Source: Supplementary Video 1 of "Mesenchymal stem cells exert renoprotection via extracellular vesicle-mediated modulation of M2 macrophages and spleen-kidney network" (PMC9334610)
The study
The authors give human adipose-derived mesenchymal stem cells (ASCs) intravenously to rats with an antibody-induced, rapidly progressive glomerulonephritis, and ask where the cells go, which immune cells they interact with and how this relates to kidney injury.

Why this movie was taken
It is a culture-dish experiment to watch ASCs and macrophages together directly. Peritoneal macrophages were washed out of WKY rats, plated overnight and cleared of floating cells; human ASCs were then added at 1 ASC to 50 macrophages. Only the ASCs were labelled beforehand, with the membrane dye DiD (red); the macrophages were given no dye. Single panel: red fluorescence over grey phase contrast, in an incubator microscope. The methods state one image every 5.5 min; total duration is not given, some frames in the file are repeats, and no clock or scale bar is visible in the frames seen. The bright white spots are not explained in the paper.

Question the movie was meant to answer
How do the DiD-labelled ASCs and the unlabelled macrophages behave together over time, and where is the red dye found?

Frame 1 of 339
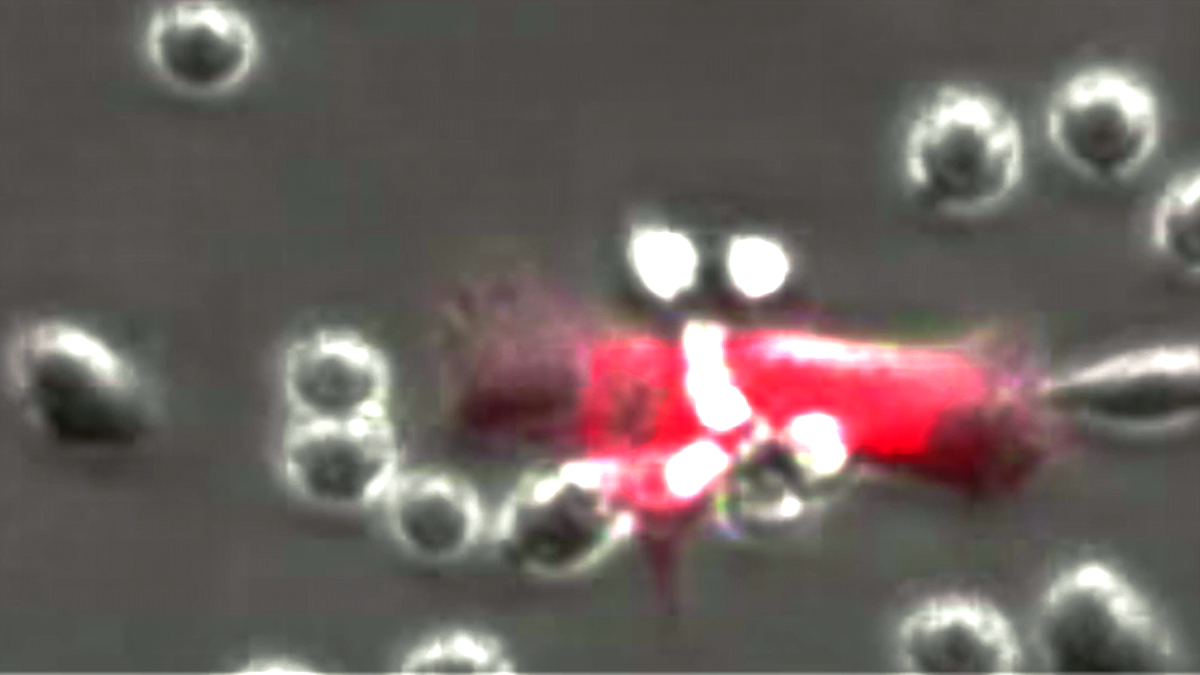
The system is a two-cell encounter: one human adipose-derived stromal cell among rat peritoneal macrophages. ASCs are large, adherent cells that pull themselves out along the substrate with actin-driven protrusions and, in other work, alter macrophage behaviour through secreted factors, vesicles and direct contact. Macrophages survey surfaces by touch and can engulf whole targets or nibble off pieces of membrane. A human cell among rat phagocytes is also foreign, so attack is as plausible as cooperation. DiD sits in the ASC's lipid membranes, so dye appearing later in a macrophage would suggest that ASC membrane had been transferred, though not by which route.

At the start the ASC is attached and spread, with strong DiD signal through its thick body, fainter signal in the thin, ruffled margins at both ends, and a short tapering process at its side. Most macrophages are compact and round; a few are elongated, one with its tip reaching the ASC's end. At least two others lie against its flank, so contact is already established. DiD appears essentially confined to the ASC, with no clear uptake by macrophages, although overlap hides the contact sites. The highly refractile bodies on and beside it may be rounded or dying cells, but their identity is unknown.

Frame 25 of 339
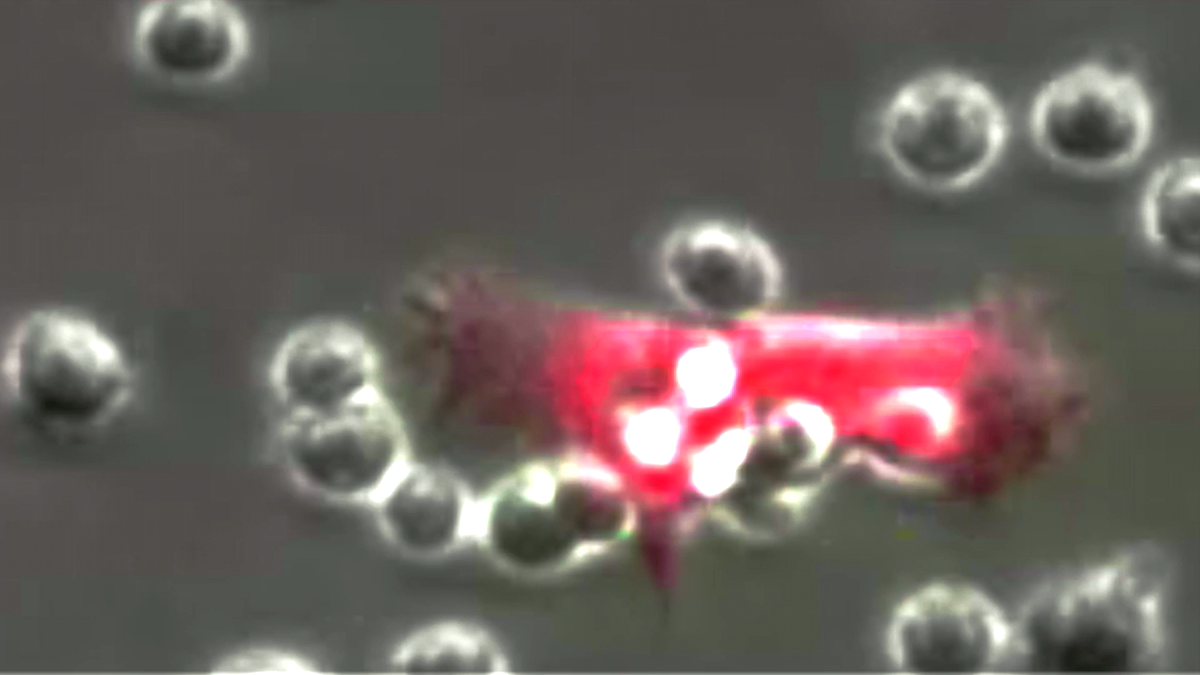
The macrophages are increasing their contact with the ASC, and at least one has probably climbed onto it. The elongated macrophage first reached its tip over the ruffled end of the ASC, then disappeared from its old place as a rounded body with a bright rim appeared on the ASC's flank nearby. This is probably the same cell, crawling across by actin-driven protrusion, though the sampling is too coarse to be certain. Another round macrophage now touches the opposite edge, where the paired refractile bodies had been. Repeated frames mean only about two new images here, roughly 11 minutes at the stated rate.

DiD signal inside the new rounded body could simply be ASC membrane above or below it, so it does not show uptake. The ASC stays spread, and its ruffled ends reach slightly farther out, which argues against early collapse. The refractile bodies shift across it, so they are probably loosely attached cells or debris rather than fixed ASC structures.

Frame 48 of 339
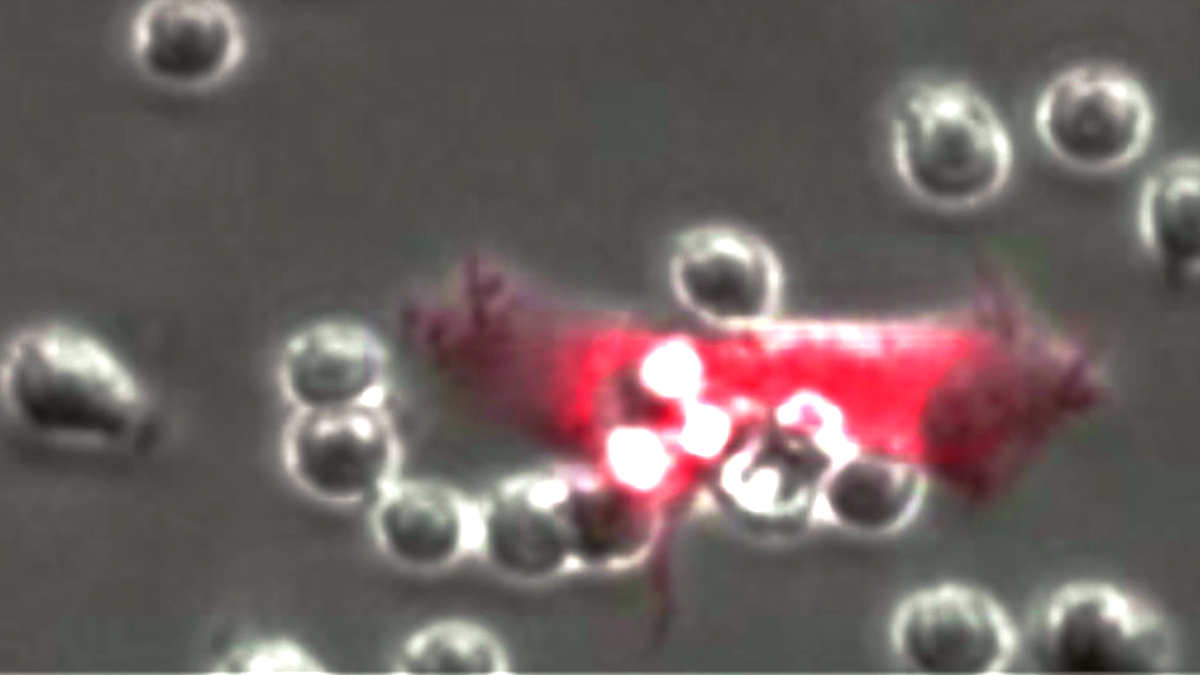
The macrophages keep contact with the ASC while rearranging within one new image, about 5.5 minutes at the stated rate. The rounded body on its flank is gone, and a dark, round macrophage now sits against the nearby edge. If this is the same cell, it crawled off without visible DiD, supporting overlap rather than uptake as the source of its earlier signal. Contact may therefore be brief probing.

The neighbouring macrophage has become irregular, with bright folds or inclusions. It may be ruffling or handling a refractile body, but engulfment is not resolved. A faintly DiD-tinted crescent beside it could be a macrophage margin over the ASC or displaced ASC membrane.

The ASC remains spread and active. Its ends have resolved into finger-like projections, consistent with actin-driven probing, while its side process narrows from a tapered spike into a thin thread without clearly lengthening, as if membrane were being drawn back from its base. Clear dye transfer is still not visible.

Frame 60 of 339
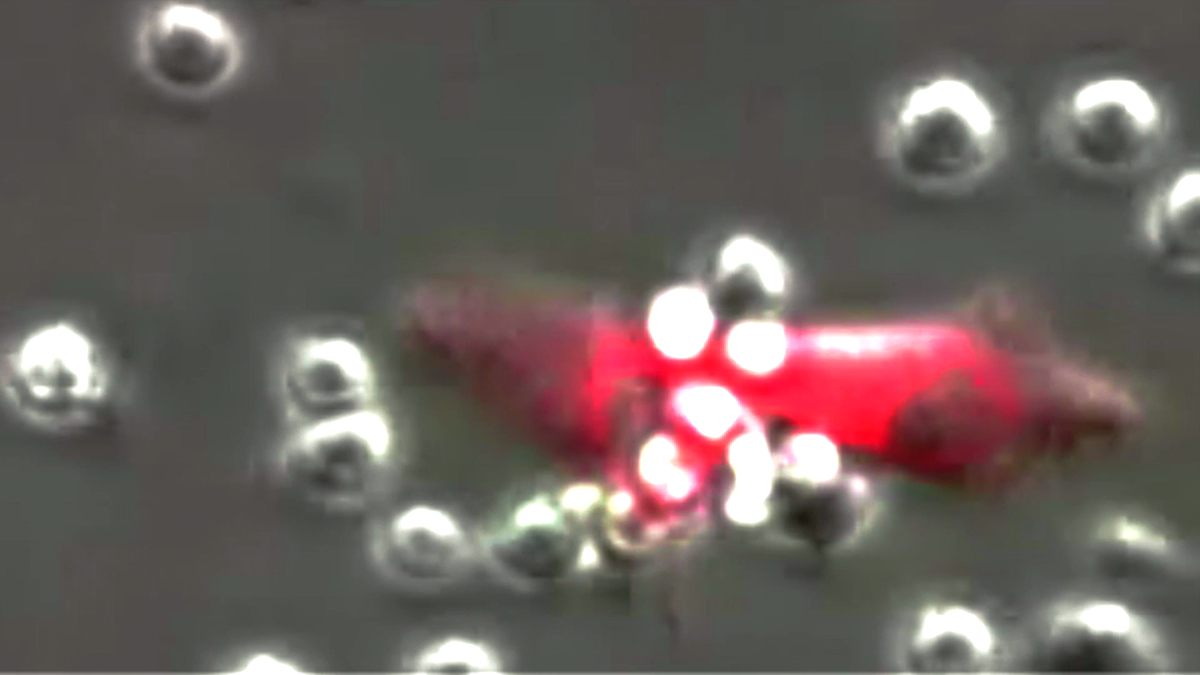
The macrophages are concentrating at the ASC's middle flank, where contact is becoming more complex over about two new images (roughly 11 minutes). The irregular macrophage and its dark neighbour now appear as one dark body with refractile pieces at its edge; they may overlap, or one may have climbed onto the ASC, but fusion or engulfment is not shown. The refractile bodies spread from a tight group into a chain across the ASC, so they are still loosely held, perhaps being pushed or pulled by the macrophages.

Near the base of the side thread, a rounded body now carries strong DiD signal between bright patches. It could be an ASC bleb, a macrophage lying over ASC membrane, or early membrane uptake; only DiD moving away with a macrophage would favour transfer. The ASC remains spread, with one end drawn into a longer point. Its fingers and thread look fainter, but a focus shift affecting all the cells means this is not evidence of retraction.

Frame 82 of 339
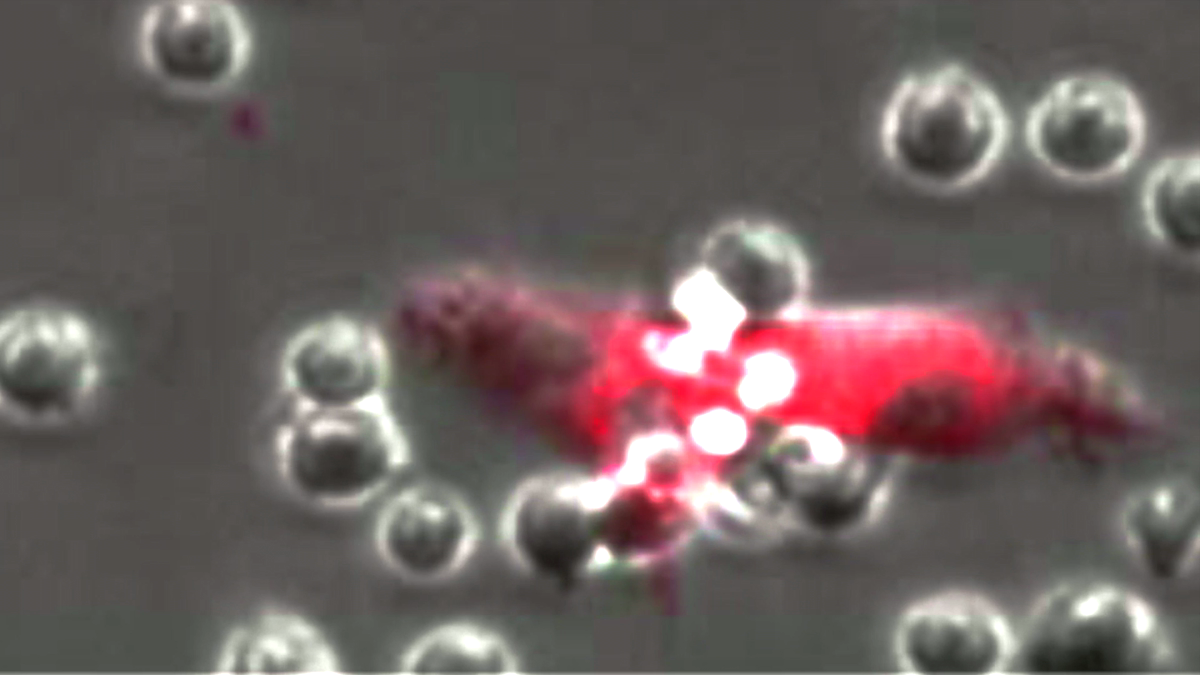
The macrophages hold their cluster at the ASC's flank, and a small DiD-positive particle is now seen away from the ASC for the first time. The particle appears in open space, then lies closer to a distant round macrophage without touching it. It could be a shed ASC membrane fragment or vesicle cluster, or a dye aggregate drifting in the medium; its release was not seen, so its source is unknown.

At the base of the side thread, the DiD-bearing body is now a darker, rounded profile pressed against an unlabelled macrophage. This makes a macrophage overlapping ASC membrane, or taking some up, more plausible, but the signal has not separated from the ASC. The refractile bodies have rearranged again, and the macrophage on the lower flank shows curved, vacuole-like outlines, possibly folds or handled material; sharper focus contributes to this detail.

The ASC stays spread, with finely ruffled ends and its thread still present, so contact has not made it collapse.

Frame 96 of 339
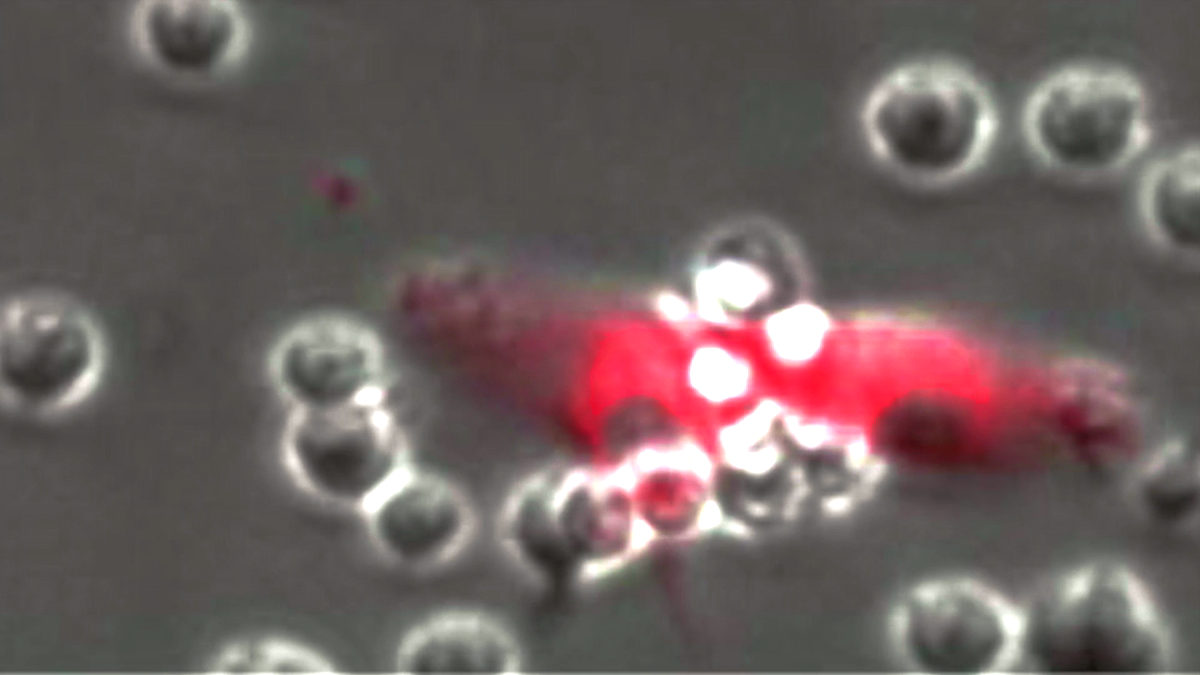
The macrophages rearrange and ruffle at the ASC's flank, and DiD now lies in two rounded profiles beside the thread's base rather than one. Over about two new images (roughly 11 minutes), a fainter profile comes to overlap the unlabelled macrophage, while a brighter one with a refractile rim sits nearer the ASC. The earlier dark body has probably shifted outward, making membrane uptake more plausible, but ASC blebs or overlapping membrane could look the same, and neither profile has left the cluster.

On the opposite edge, a refractile body first sits beside a macrophage, then within its enlarged, paler outline. The macrophage may be spreading over or engulfing it, though one could simply lie above the other. The lower-flank macrophages become lobed and folded, consistent with active ruffling.

The free DiD particle moved away from the distant macrophage toward the ASC's end, so it was not captured there and probably drifted. The ASC stays spread, its thread clearly extended.

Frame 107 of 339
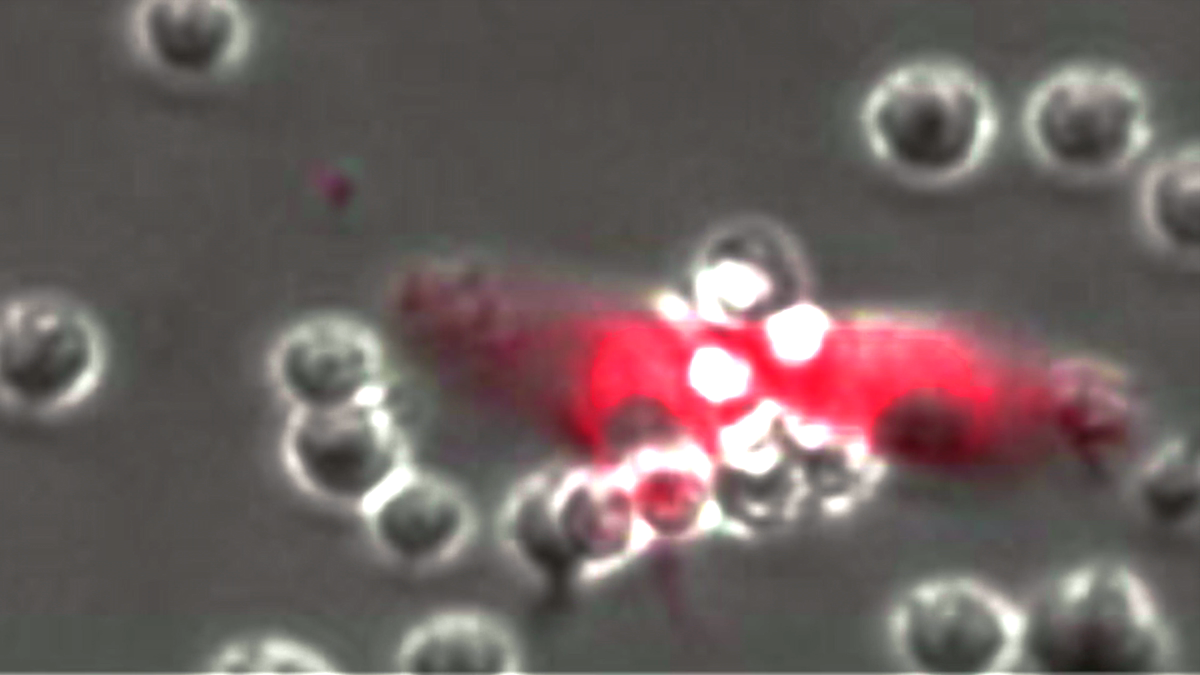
The cells show no change here because this interval holds a single repeated image. Every macrophage, the refractile bodies, the two DiD-bearing profiles beside the thread's base and even the free DiD particle, which had been drifting, keep their positions exactly. The pause therefore cannot be read as stable adhesion, arrested phagocytosis or quiet macrophages. Slight softening of the ASC's thread and margins is within image-compression variation and does not show retraction.

The open question also stands: DiD in the two profiles could be membrane taken up by macrophages, ASC blebs, or ASC membrane overlapping unlabelled cells, and neither profile has separated from the cluster.

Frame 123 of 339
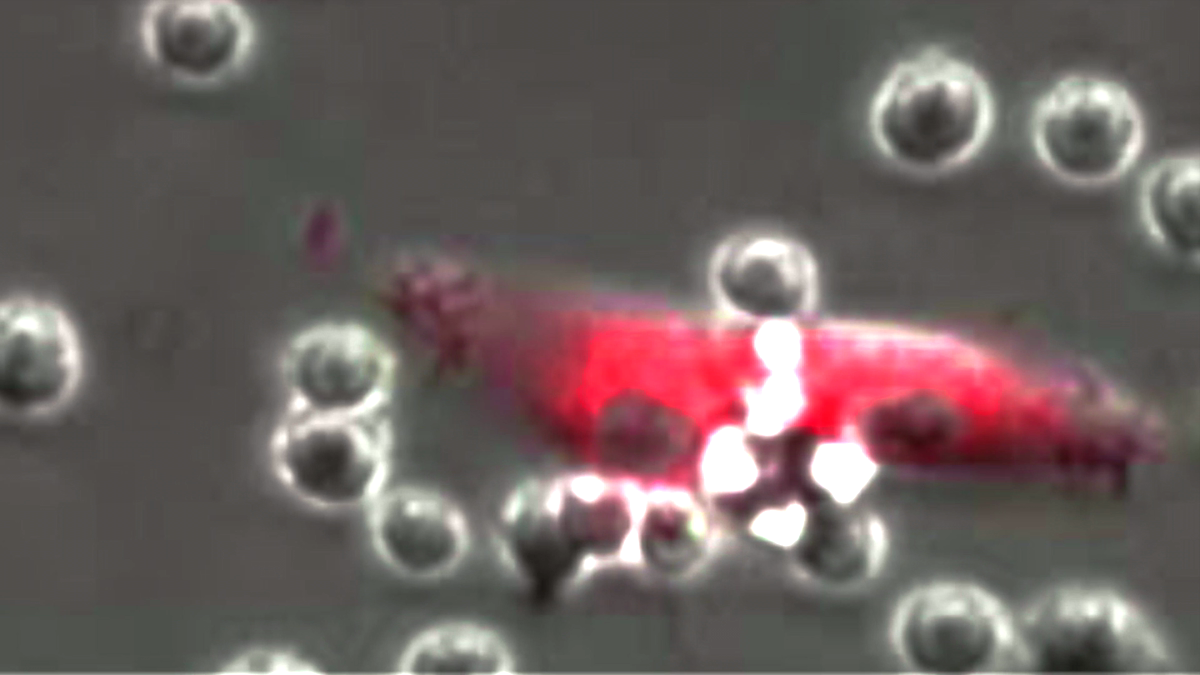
The macrophages rearrange around the ASC without visibly breaking it down. The macrophage on the opposite edge has gone from an enlarged, pale outline containing a refractile body to a compact, round cell, while refractile bodies line up on the ASC below it. This weakens the engulfment I suggested at frame 96; temporary spreading or overlap fits better. At the lower flank, the folded mass separates into a round, unlabelled macrophage and a dark, irregular body ringed by refractile pieces, probably another macrophage draped over the ASC's edge.

Beside the thread's base, the brighter DiD profile dims over about two new images (roughly 11 minutes), leaving a small DiD spot in a round, macrophage-like cell. Most of its earlier signal was therefore probably overlapping ASC membrane, though focus may contribute. The remaining spot could be membrane taken up or still overlying. The ASC stays spread; the two dark ovals within it could be nuclei or overlapping macrophages.

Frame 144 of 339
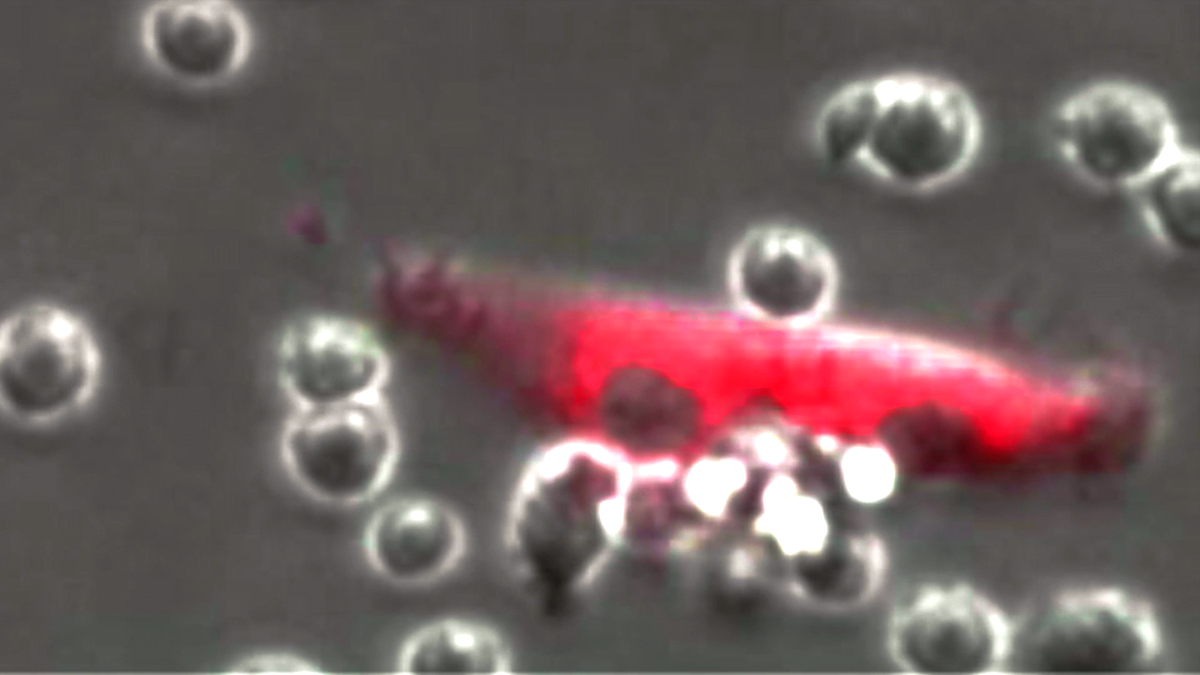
The macrophage cluster at the ASC's flank is becoming the gathering place for the refractile bodies, while the ASC beneath stays intact. Over about two new images (roughly 11 minutes), the chain crossing the ASC first shifts sideways, then clears, as bright pieces crowd among the lower-flank macrophages. Those macrophages may be dragging or handling the bodies, but passive rolling fits too, and engulfment is not resolved. The uncovered ASC has continuous DiD and no visible breach, supporting loose attachment on its surface.

Beside the thread's base, a macrophage now has one broad, bright-rimmed outline enclosing a DiD-tinted patch that had been a separate profile. It may have spread over or around ASC membrane, so uptake remains possible, but overlap is not excluded. Its neighbour loses its crisp rim and carries diffuse, weak DiD, still within the cluster.

The two dark ovals persist near the ASC's lower edge, perhaps as macrophages overlapping it. The macrophage opposite stays in contact, without visible DiD.

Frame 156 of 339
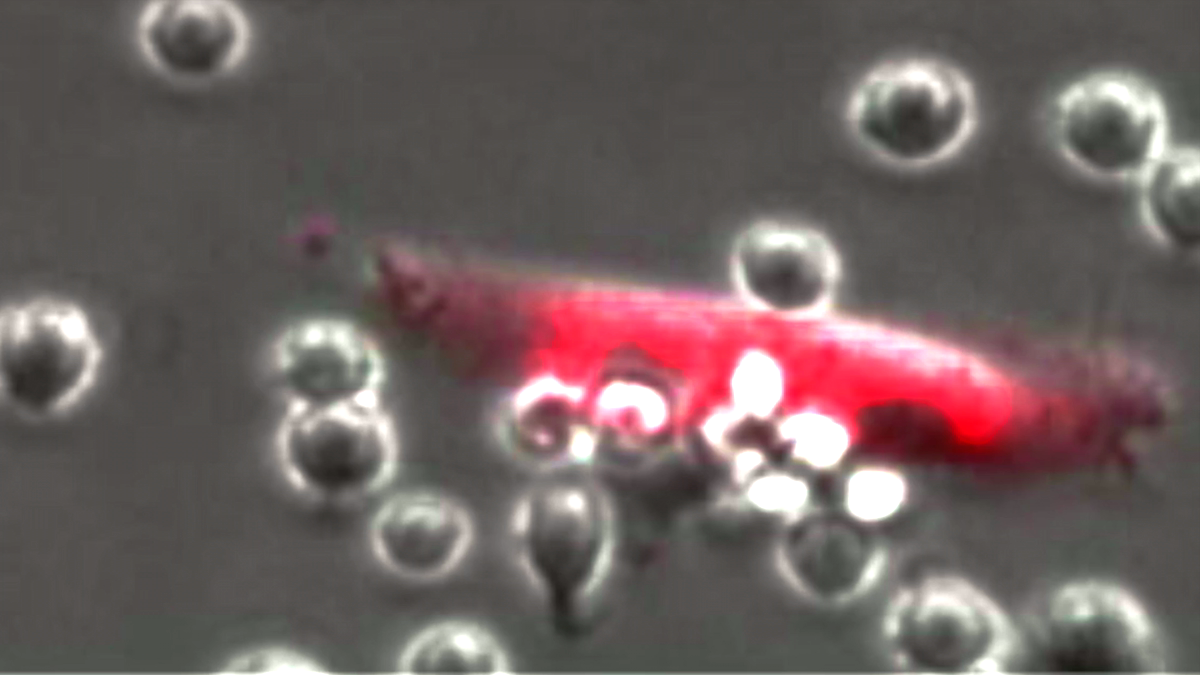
The ASC withdraws the side lobe that lay among the macrophages, within one new image (about 5.5 minutes at the stated rate). Its DiD edge there retreats by roughly one macrophage width, and the already faint thread is no longer visible. This is probably retraction of a side protrusion as the cell lengthens along its main axis, now about 1.3 times its starting length. The macrophage that seemed to surround DiD-tinted material hardly moves; it is left behind as a separate, teardrop-shaped cell with a tapered tail and no clear DiD. The patch at frame 144 was therefore more likely overlapping ASC membrane, or temporary wrapping, than stable uptake.

Two ring-like bodies with bright crescents now lie along the withdrawn edge, weakly DiD-tinted, perhaps carried back with it. They could be rounded cells, blebs or handled debris over ASC membrane. One occupies the place of a dark oval, so that oval was more likely an overlying body than a nucleus; the other oval persists.

The refractile bodies loosen into a ring, one back over the ASC, so they remain mobile. The ASC stays spread, its far end extending fine fingers, and the macrophage opposite remains attached and unlabelled.

